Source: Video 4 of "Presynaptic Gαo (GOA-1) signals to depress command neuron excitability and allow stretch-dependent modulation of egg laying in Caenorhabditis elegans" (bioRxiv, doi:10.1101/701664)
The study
The authors alter signalling by the G protein Gαo in chosen cells of the worm's egg-laying circuit, and record calcium and behaviour. The HSNs are a pair of serotonergic command neurons that synapse onto the vulval muscles.

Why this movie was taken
To examine HSN calcium when Gαo is blocked in these neurons. A freely behaving adult hermaphrodite, 24 h after late L4, expresses Pertussis Toxin (which inactivates Gαo) from the tph-1 promoter, plus GCaMP5 (calcium sensor) and mCherry (reference) for HSN imaging. Colour shows the GCaMP5:mCherry ratio: blue low, red high; the worm's body appears in grey. Confocal recording at about 20 frames per second between coverslip and agar; only one HSN is captured at a time. Stage and focus were moved by hand, so the view may shift. Head at top, tail at bottom. The file opens with a title card. No clock or scale bar is visible in the frames supplied; playback speed is not stated.

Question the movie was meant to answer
What is the pattern of HSN calcium over time when Gαo is blocked in these neurons, and how does it relate to any egg laying?

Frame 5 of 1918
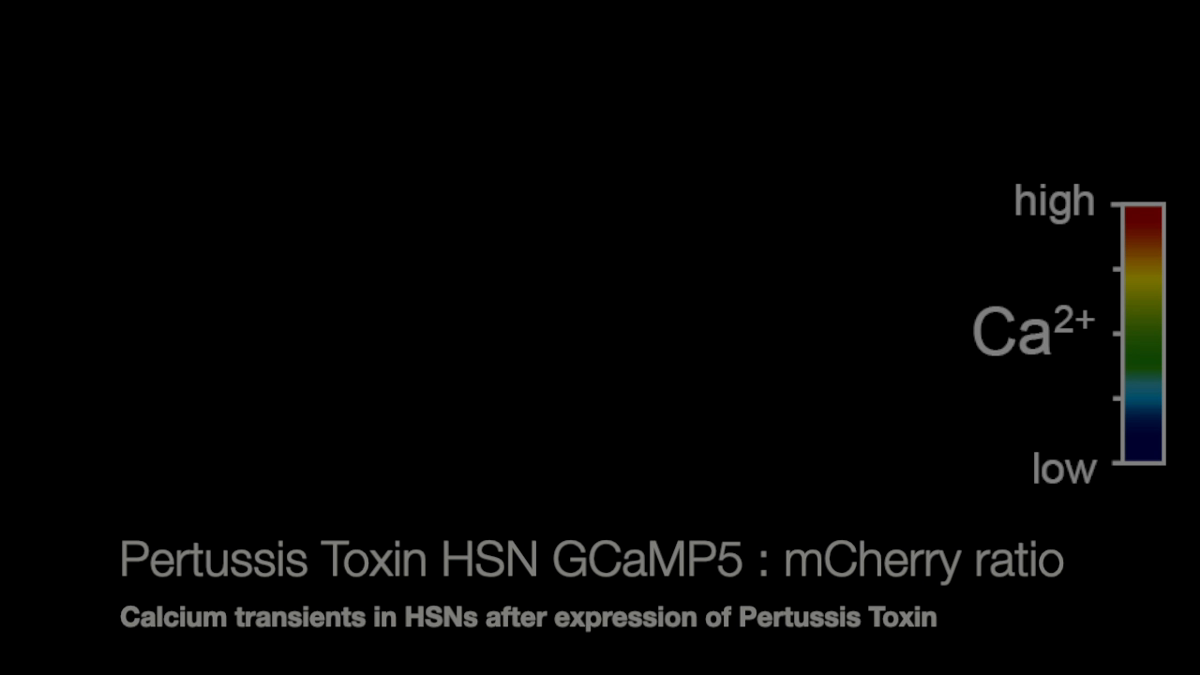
The HSNs are a left-right pair of motor neurons near the mid-body vulva. Each sends an axon to the vulva, where it synapses onto the vm2 vulval muscles and the VC neurons. In wild-type worms, earlier work shows that the HSNs are mostly quiet, with sparse calcium transients, and then enter active phases lasting a few minutes. During these phases they fire bursts and release serotonin and NLP-3 peptides, making the muscles excitable enough to contract fully and expel eggs from the uterus.

Gαo acts as a brake on this system. Inhibitory receptors signal through it to lower HSN excitability and transmitter release, probably in part through potassium channels, and it opposes the Gαq pathway. Pertussis Toxin ADP-ribosylates Gαo so that receptors can no longer activate it. The experiment therefore asks whether HSN still falls silent between bursts without this brake, and whether its activity still matches egg release. The tph-1 promoter is also active in other serotonergic neurons, so effects from outside HSN remain possible.

The neuron's current state is unknown, because the frame holds only the title card and ratio scale, with no worm in view. The card announces HSN transients, but none can be seen yet. Normalising GCaMP5 to mCherry will help separate calcium changes from movement and focus drift.

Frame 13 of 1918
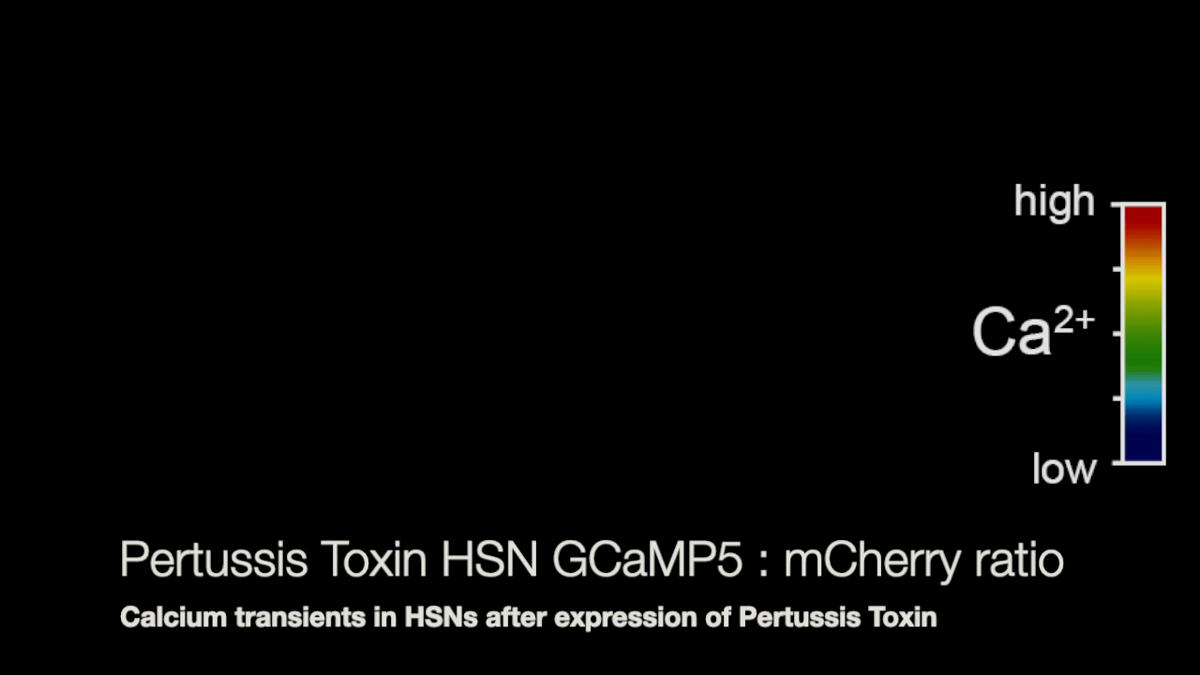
The HSN's activity is still unknown, because the worm has not yet come into view: only the title card has brightened, which says nothing about calcium or egg laying. The ratio scale carries no numbers, so it will rank calcium as lower or higher within this recording but will not give concentrations or allow a direct comparison with a wild-type worm.

When the neuron appears, the informative feature will be timing. If Gαo mainly sets how readily HSN reaches threshold, blocking it should probably shorten or abolish the silent gaps between transients. If it acts mainly downstream of calcium entry, on transmitter release, HSN calcium could look near normal while egg laying rises. GCaMP5 reports calcium rather than voltage or release, so closely spaced spikes may merge into one transient.

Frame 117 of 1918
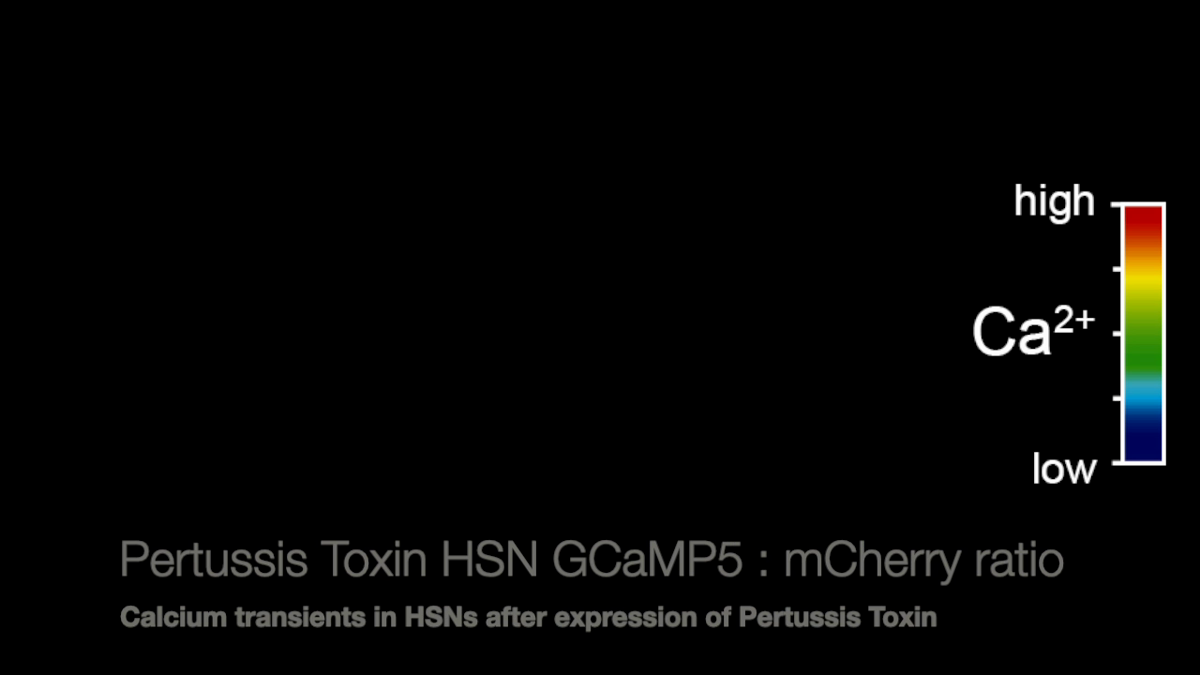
The HSN and the worm are still out of view, so this interval gives no evidence about calcium or egg laying. Only the title text has faded, while the ratio scale stays on, and the darkness means an absence of recording rather than a silent neuron.

One point will matter when the recording starts. The worm will have carried the toxin for some time, probably since the tph-1 promoter switched on as HSN matured, so the movie will show a circuit that has already adapted to losing Gαo signalling, not the immediate effect of removing it. Frequent egg laying, if it occurs, would also leave few eggs in the uterus. In other work, uterine stretch from stored eggs helps sustain HSN burst firing, so strong HSN activity with few eggs in the uterus would suggest that the neuron no longer depends much on that feedback.

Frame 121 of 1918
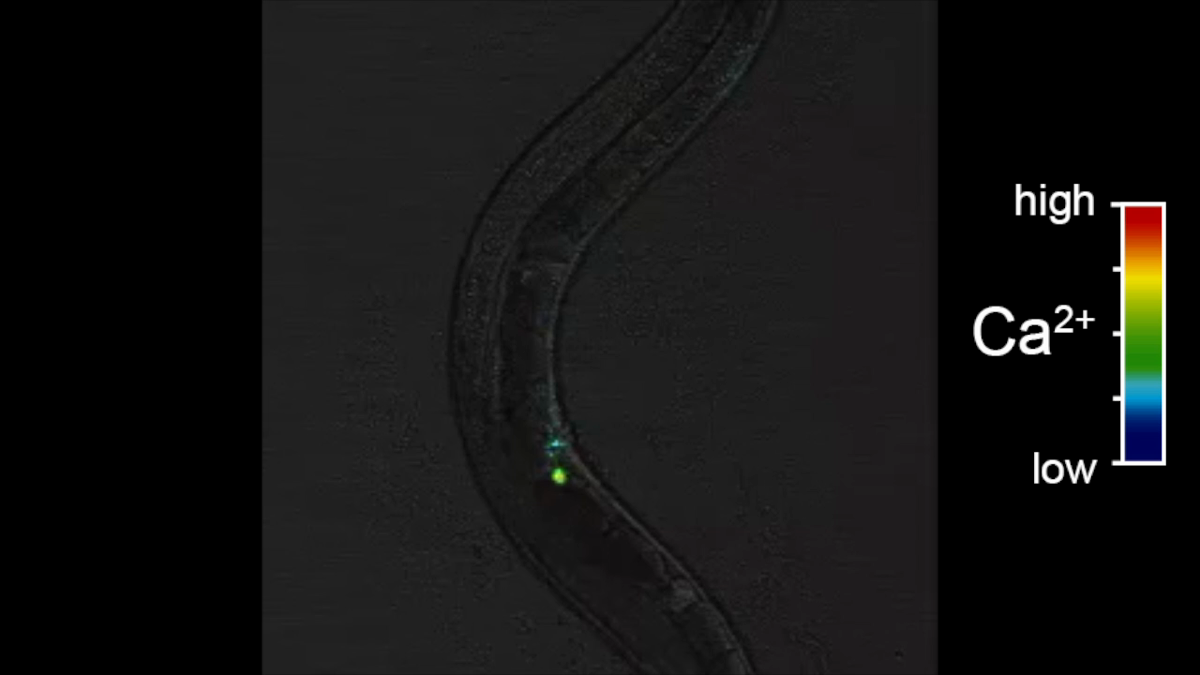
The HSN is now in view, with calcium above the low end of the scale at its cell body. The compact spot beside the ventral body wall is probably the soma, which in adults lies just behind the vulva. The branched patch just ahead of it is probably the HSN's synaptic region at the vulva, where the axon gives off short branches onto the vulval muscles and VC neurons (PMC10081309), and the faint streak continuing toward the head fits its axon.

The soma's ratio is about the middle of the scale, while the presumed synaptic region's is nearer a quarter. This could mean that calcium differs between compartments, but weak signal or different focus in the thin processes could also contribute. One moment cannot show whether this is a transient rising, one decaying, or a raised baseline.

No egg is visible outside the worm, and no clear row of eggs stands out in the mid-body, whereas a wild-type control filmed in the same way shows its uterus packed with them. That fits a uterus emptied by frequent laying, although contrast here is too poor to exclude one or two eggs.

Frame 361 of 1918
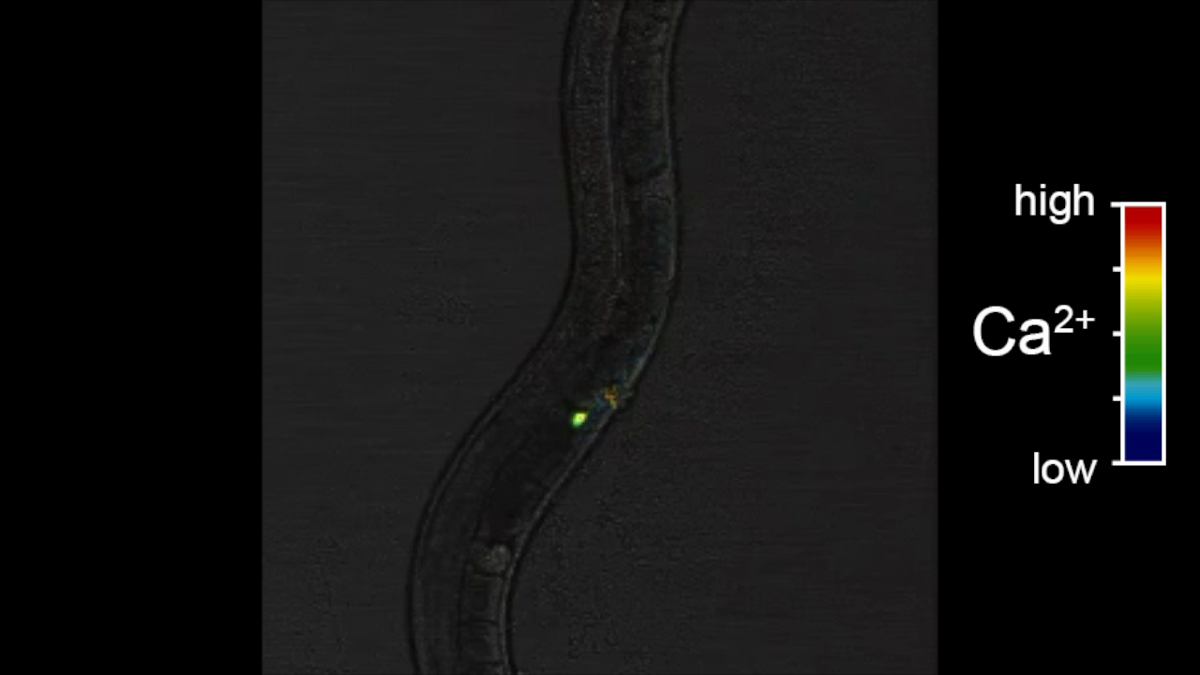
The HSN comes down from one calcium elevation and then fires a new transient. Soma calcium falls early from about the middle of the scale to about a third and stays there, while the presumed synaptic region at the vulva sinks to about a tenth. Both then rise abruptly at the very end, the synaptic region to above three-quarters and the soma back to about the middle. The first view therefore most likely caught a decaying transient, not a fixed high baseline, and without Gαo signalling this neuron can still return to low synaptic calcium.

The gradual fall and fast rise fit calcium clearance followed by renewed spiking that opens voltage-gated channels. The synaptic region probably swings further because thin processes have little volume to dilute entering calcium. That part now exceeds the soma, so its earlier lower ratio was not simply a fixed offset.

The worm keeps bending, but no egg emerges, so this transient has not yet produced visible egg release. Boxy cells behind the mid-body are probably oocytes, with no clear eggs between them and the vulva.

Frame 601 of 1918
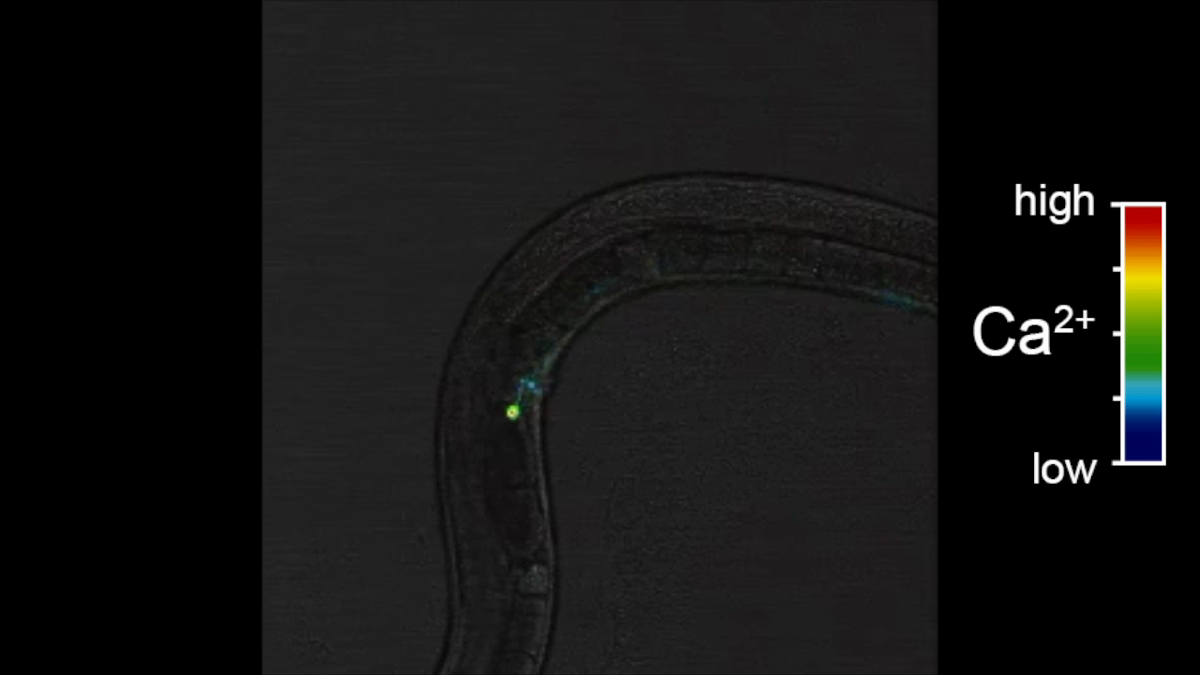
The HSN's transient peaks and then clears, the presumed synaptic region by the vulva emptying well before the soma. That region stays at about four-fifths of the scale for the first fifth of the interval, then falls through the middle to below a third by mid-interval and keeps sinking. The rise was abrupt but the decline is drawn out, which fits firing that tapers off while pumps and exchangers remove calcium, plus some lag from GCaMP5. The neuron can therefore still quiet its synapses between transients without Gαo signalling.

The soma first fills further, from about the middle to roughly three-quarters, after the synaptic region is already near its peak. It then eases only to about the middle. A larger volume loading over several spikes and emptying slowly would explain both delays.

No egg emerges, so this transient passed without visible laying. Boxy cells, probably oocytes, also line the gonad ahead of the vulva, with no clear eggs nearby, consistent with a nearly empty uterus. Bright cells briefly visible toward the head are probably other neurons expressing the reporters, not HSN.

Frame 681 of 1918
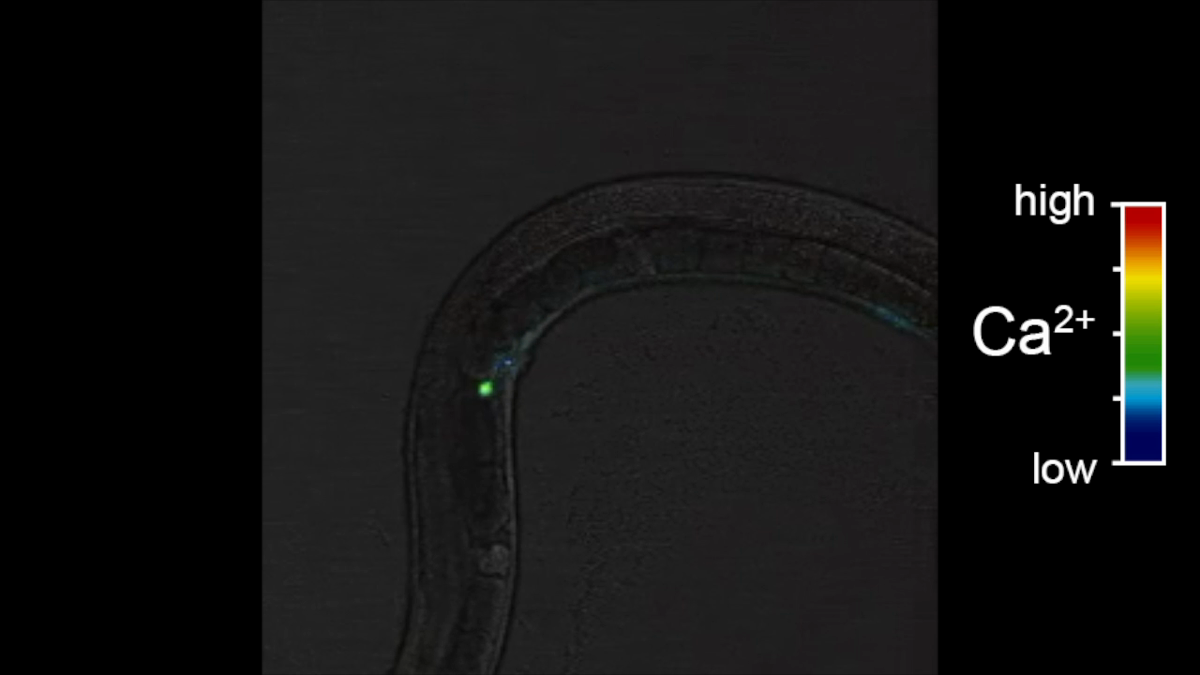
The HSN goes on quieting, with calcium now draining from both compartments and no new transient interrupting the fall. The presumed synaptic region at the vulva slides to about a tenth of the scale and stays there. The soma follows more slowly, from about the middle to about a third.

This delayed somatic fall favours slow clearance over a fixed high resting ratio, although some resting offset may remain. The soma has less membrane per volume than the thin processes, so its pumps and exchangers probably need longer to remove calcium that entered during firing. The smooth decline in both parts suggests little or no continued spiking, so even with Gαo blocked the neuron can fall quiet, perhaps through spike-activated potassium currents or a lapse in excitatory drive.

No egg emerges, and the worm largely holds its bend, so the quiet synapse coincides with no visible egg laying.

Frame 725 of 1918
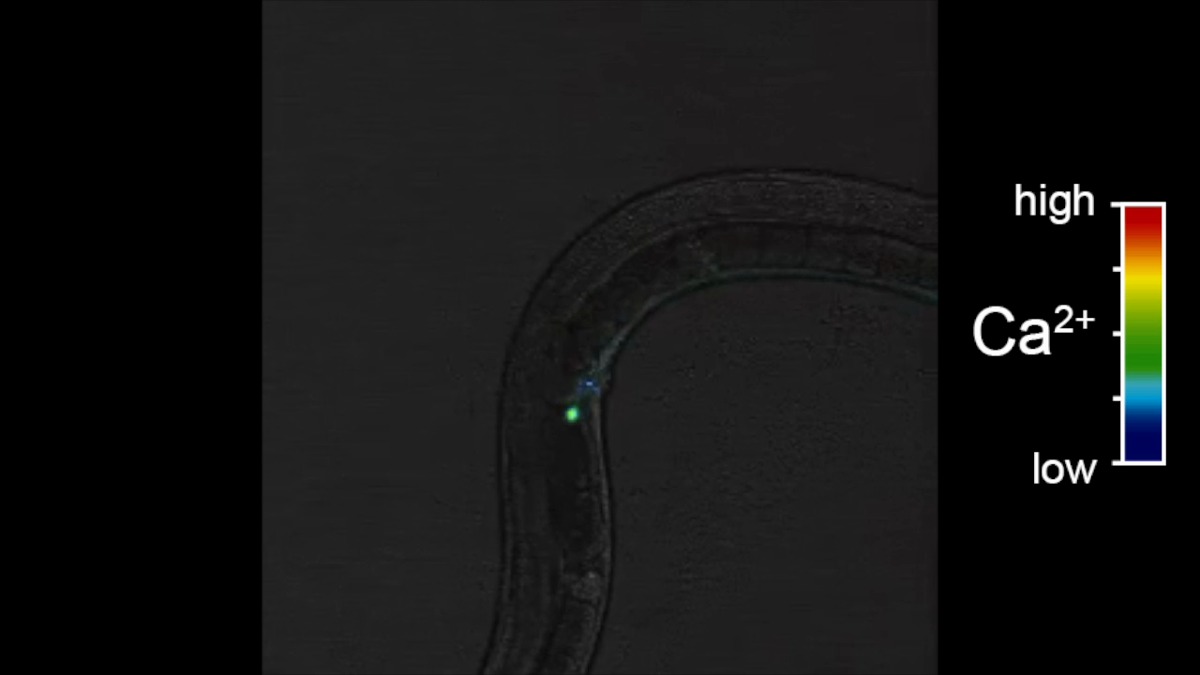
The HSN stays quiet through this interval. Calcium at the presumed synaptic region by the vulva remains near the bottom of the scale, while the soma holds at about a third with no new rise. Because the soma has returned to the level it held before the last transient and no longer falls, this is probably its resting ratio, higher than that of the processes. Blocking Gαo has therefore not locked this HSN into continuous firing.

The head, curled toward the ventral side, swings briefly into view, and its reporter-expressing cells are mostly low apart from one small spot near the top of the scale. These are probably head neurons; the spot could reflect activity there, but it appears as more tissue enters view, so it is not evidence of a timed transient. A faint ventral streak between vulva and head fits HSN's axon running in the nerve cord.

No egg emerges while the HSN is quiet.

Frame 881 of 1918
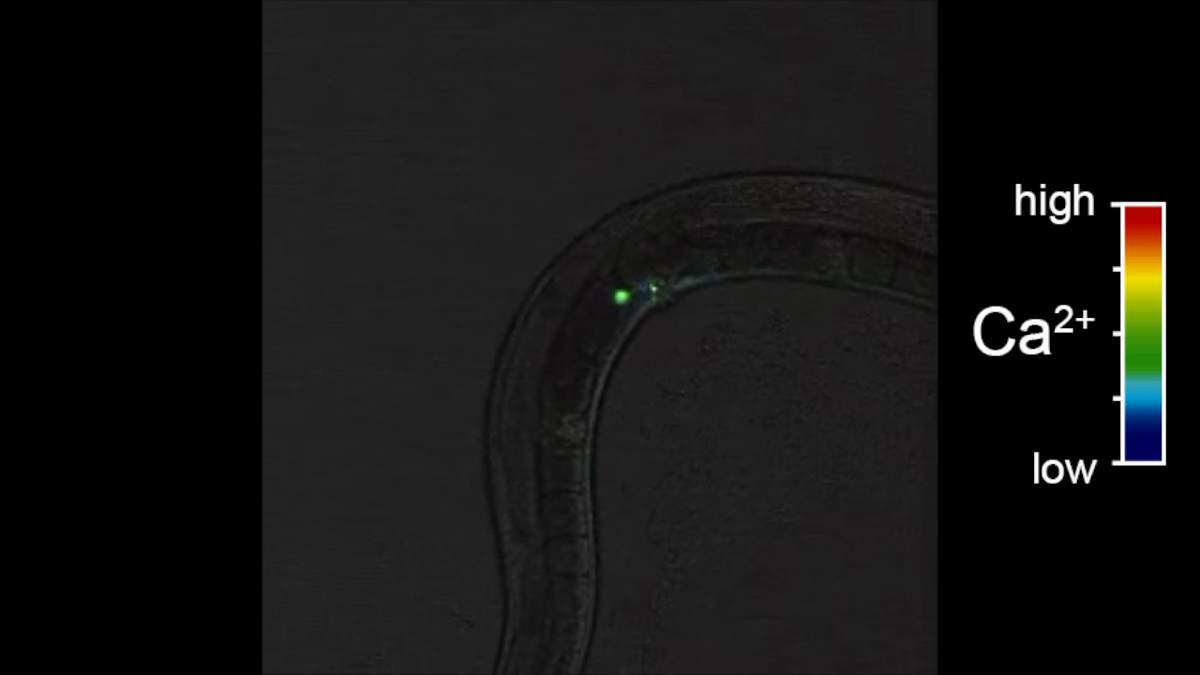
The HSN ends its quiet period and starts a new calcium transient. Through almost all of the interval the presumed synaptic region at the vulva stays near the bottom of the scale and the soma just under a third. In the last few frames the synaptic points climb abruptly to about a third, while the soma has barely begun to change. A rise that starts at the synaptic branches and has hardly reached the soma fits renewed spiking and calcium entry rather than slow drift, the small-volume processes showing it first. So with Gαo blocked, this HSN alternates between firing and quiet, at least over these transients.

The worm also slides forward, carrying the vulva into the ventral bend. Bend-linked circuit feedback could have helped trigger firing, but one coincidence cannot show that. A rounded, grainy structure between the dark uterus and the oocytes behind it is probably the posterior spermatheca. No egg has emerged.

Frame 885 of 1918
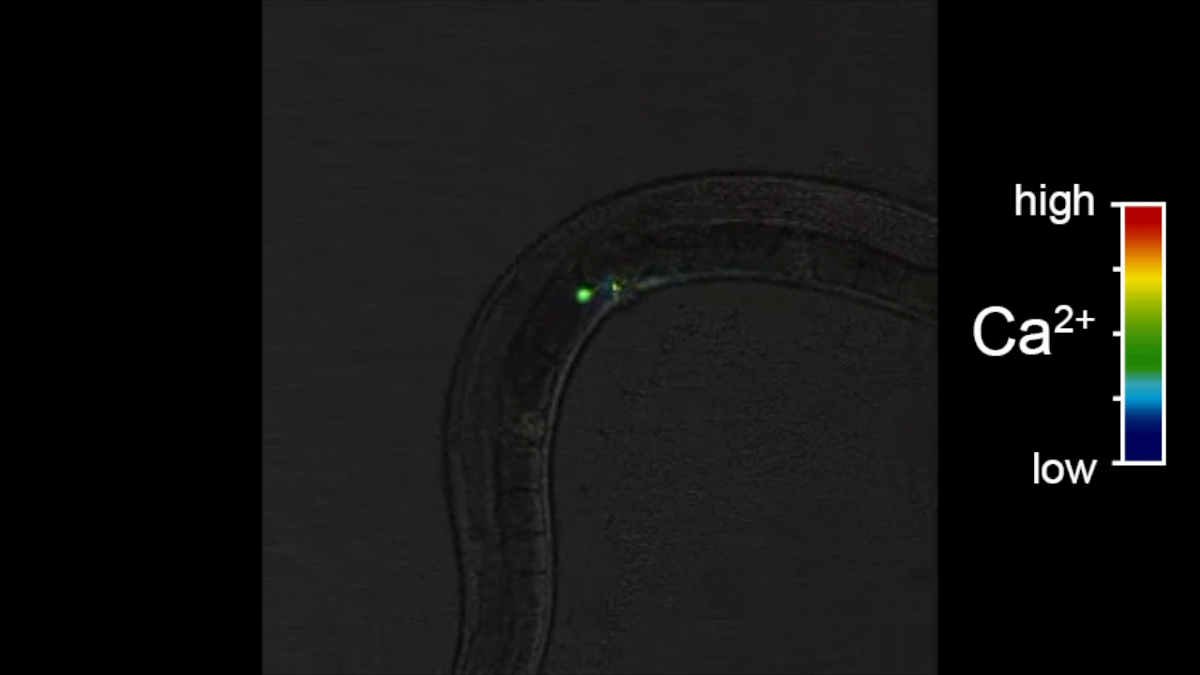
The HSN's new transient is still rising. Within these few frames the small bright points at the presumed synaptic region by the vulva climb from about a third of the scale to about the middle, while the soma stays near a third. A continuing synaptic rise while the whole body shifts in view makes a one-frame movement artefact unlikely and supports a real transient.

The high ratio is confined to those points, while fainter signal just around them remains near the low end. Calcium may be entering mainly at presynaptic sites rich in voltage-gated channels, but weak signal at the edges of thin processes could give the same low ratio.

No egg emerges and the vulval region does not visibly change shape. The interval is too brief to show whether this transient will build into a burst or recruit the vulval muscles.

